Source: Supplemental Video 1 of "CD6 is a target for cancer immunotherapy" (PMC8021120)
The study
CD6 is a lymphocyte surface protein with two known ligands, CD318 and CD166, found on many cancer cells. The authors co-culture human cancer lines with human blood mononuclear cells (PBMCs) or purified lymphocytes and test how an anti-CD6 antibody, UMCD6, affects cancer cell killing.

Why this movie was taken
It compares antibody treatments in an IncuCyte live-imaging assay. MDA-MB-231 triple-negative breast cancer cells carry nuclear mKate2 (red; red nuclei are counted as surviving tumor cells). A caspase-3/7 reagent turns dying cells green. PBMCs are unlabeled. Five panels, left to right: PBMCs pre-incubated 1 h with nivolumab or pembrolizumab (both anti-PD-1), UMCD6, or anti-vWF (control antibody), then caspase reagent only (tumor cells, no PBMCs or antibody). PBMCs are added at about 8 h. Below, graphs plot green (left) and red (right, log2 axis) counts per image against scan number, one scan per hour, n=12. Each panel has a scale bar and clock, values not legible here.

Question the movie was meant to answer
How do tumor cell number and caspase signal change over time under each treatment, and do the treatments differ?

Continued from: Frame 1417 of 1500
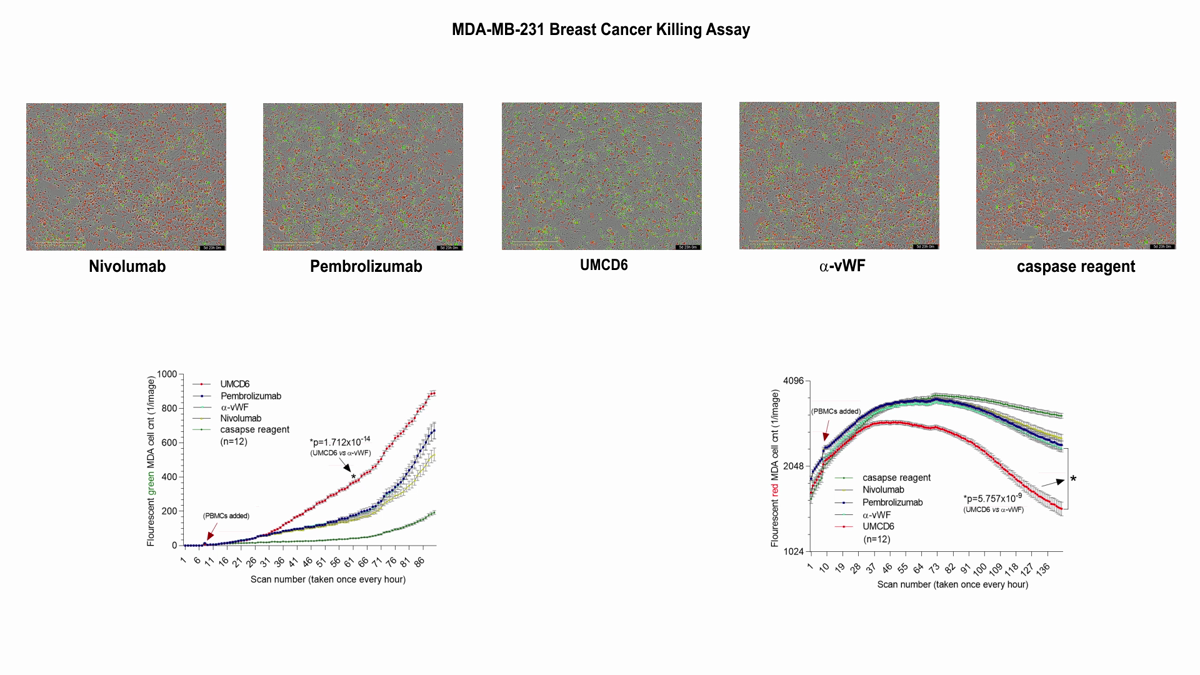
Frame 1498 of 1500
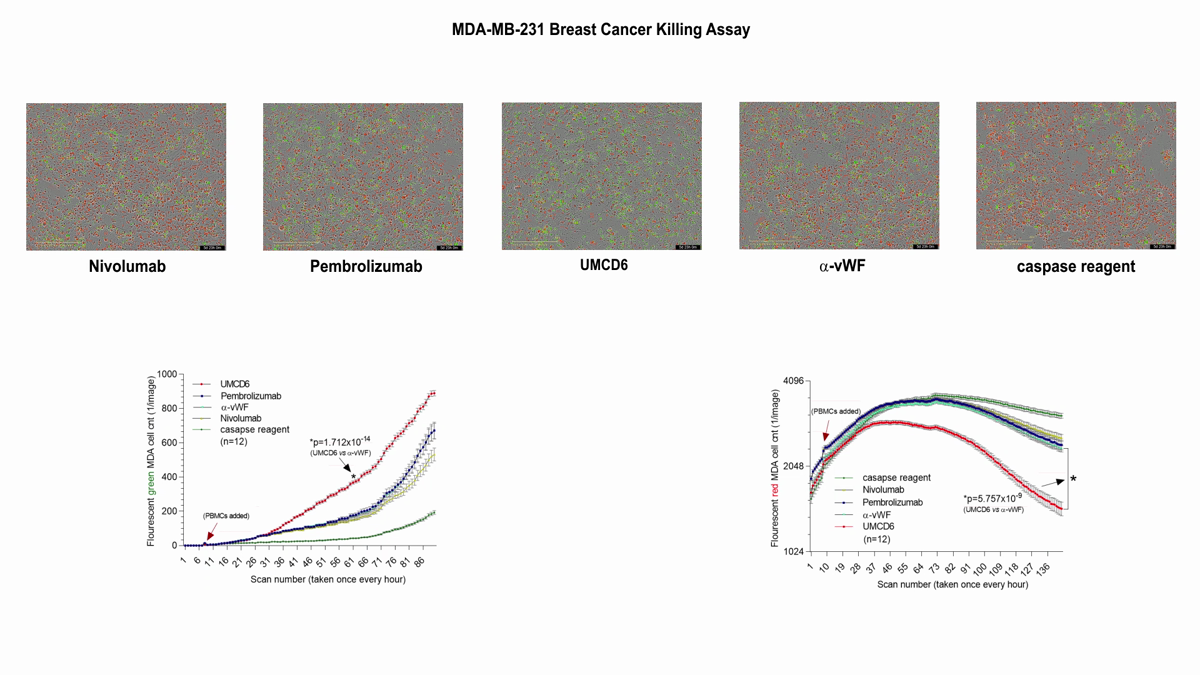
The tumor cells and lymphocytes show no new behavior, because the final 143 h scan is still being held and the cells and curves are unchanged. The populations therefore end as already described: UMCD6 co-cultures keep the fewest mKate2-positive tumor cells, the other PBMC wells are intermediate, and tumor cells alone survive best.

The UMCD6 effect is the best controlled of these differences, since anti-vWF wells also contain PBMCs and an antibody. It supports stronger tumor killing with UMCD6, probably through lymphocyte CD6. If the 12 replicates are wells from one donor, which is not stated here, the small p-values would not show how consistently lymphocytes from different people respond.

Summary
MDA-MB-231 cells divide while lymphocytes among the added PBMCs find and attack them. mKate2 counts surviving tumor cells; caspase-3/7 signal reports apoptosis. All populations grew from about 1,570-1,850 nuclei per image, and PBMC addition near 8 h caused no immediate loss. UMCD6 wells diverged first: their caspase-3/7 count pulled ahead at about 30-38 h as growth slowed, tumor number peaked near 2,920 around 40-50 h, then fell, fastest (about 1.3% per hour) around 100-110 h and easing to 0.8%, to roughly 1,450 at 143 h. The other PBMC wells plateaued near 3,400-3,500 until about 72 h, then declined to about 2,370-2,580. Tumor cells without PBMCs declined least, from about 3,600 to 3,100, probably through crowding or depletion. The likely explanation is that UMCD6 makes lymphocytes more cytotoxic. In other work it makes them internalize CD6 within 6 h and raises the activating receptor NKG2D-DAP10 in an NK line (PMC10821976), so lost restraint and active stimulation are both possible. The movie shows neither CD6 nor the killer cells. After 143 h only the final scan is held.

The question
The movie clearly answers that UMCD6 differs from anti-vWF. UMCD6 wells develop more caspase-3/7-positive cells (about 890 against 530-670 in the other PBMC wells and 190 without PBMCs near scan 90) and keep about 40% fewer tumor cells at the end. Frame 286 shows the divergence, 475 and 655 the caspase lead and net loss, and 1225 and 1498 the endpoint and p-values. By frame 844 caspase signal is already fading in the PBMC fields, so late brightness does not track death. Neither anti-PD-1 antibody visibly beat anti-vWF. The mechanism is answered only partly: UMCD6 without PBMCs is missing, dying PBMCs could add caspase signal, the caspase graph stops near scan 90, and donor number is not stated.

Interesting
1. UMCD6 acts after a lag of over 20 h, despite pre-incubation, and longer than internalization takes in other work. Lymphocytes may need to change receptors or activate, or tumor cells may need several sublethal hits. The lag is clear; its cause is a guess. Track individual contacts, CD6 and activation markers, and compare pre-activated NK and T cells.

2. Caspase-3/7 activation accelerates from about scan 68 in every population, including tumor cells alone, but more with PBMCs. All five fields change appearance and mKate2 counts step up at about the same time, so handling or refocusing is likely involved, although the rise continues afterward. Culture stress may sensitize tumor cells to killing, or alloreactive T cells may be expanding. I am confident of the shared upturn, less so of any biological cause. Vary density, refresh medium and use donor-matched targets.

3. Nivolumab wells show fewer caspase-positive cells than pembrolizumab wells and finish with slightly more tumor cells; pembrolizumab stays close to anti-vWF. In the same paper's lung cancer movie both anti-PD-1 antibodies raise caspase counts above anti-vWF, so the lack of effect here is not general. The antibodies might affect these lymphocytes differently, but unequal starting densities make this low confidence. Match seeding, repeat across donors, titrate both antibodies and measure PD-1 occupancy and PD-L1.

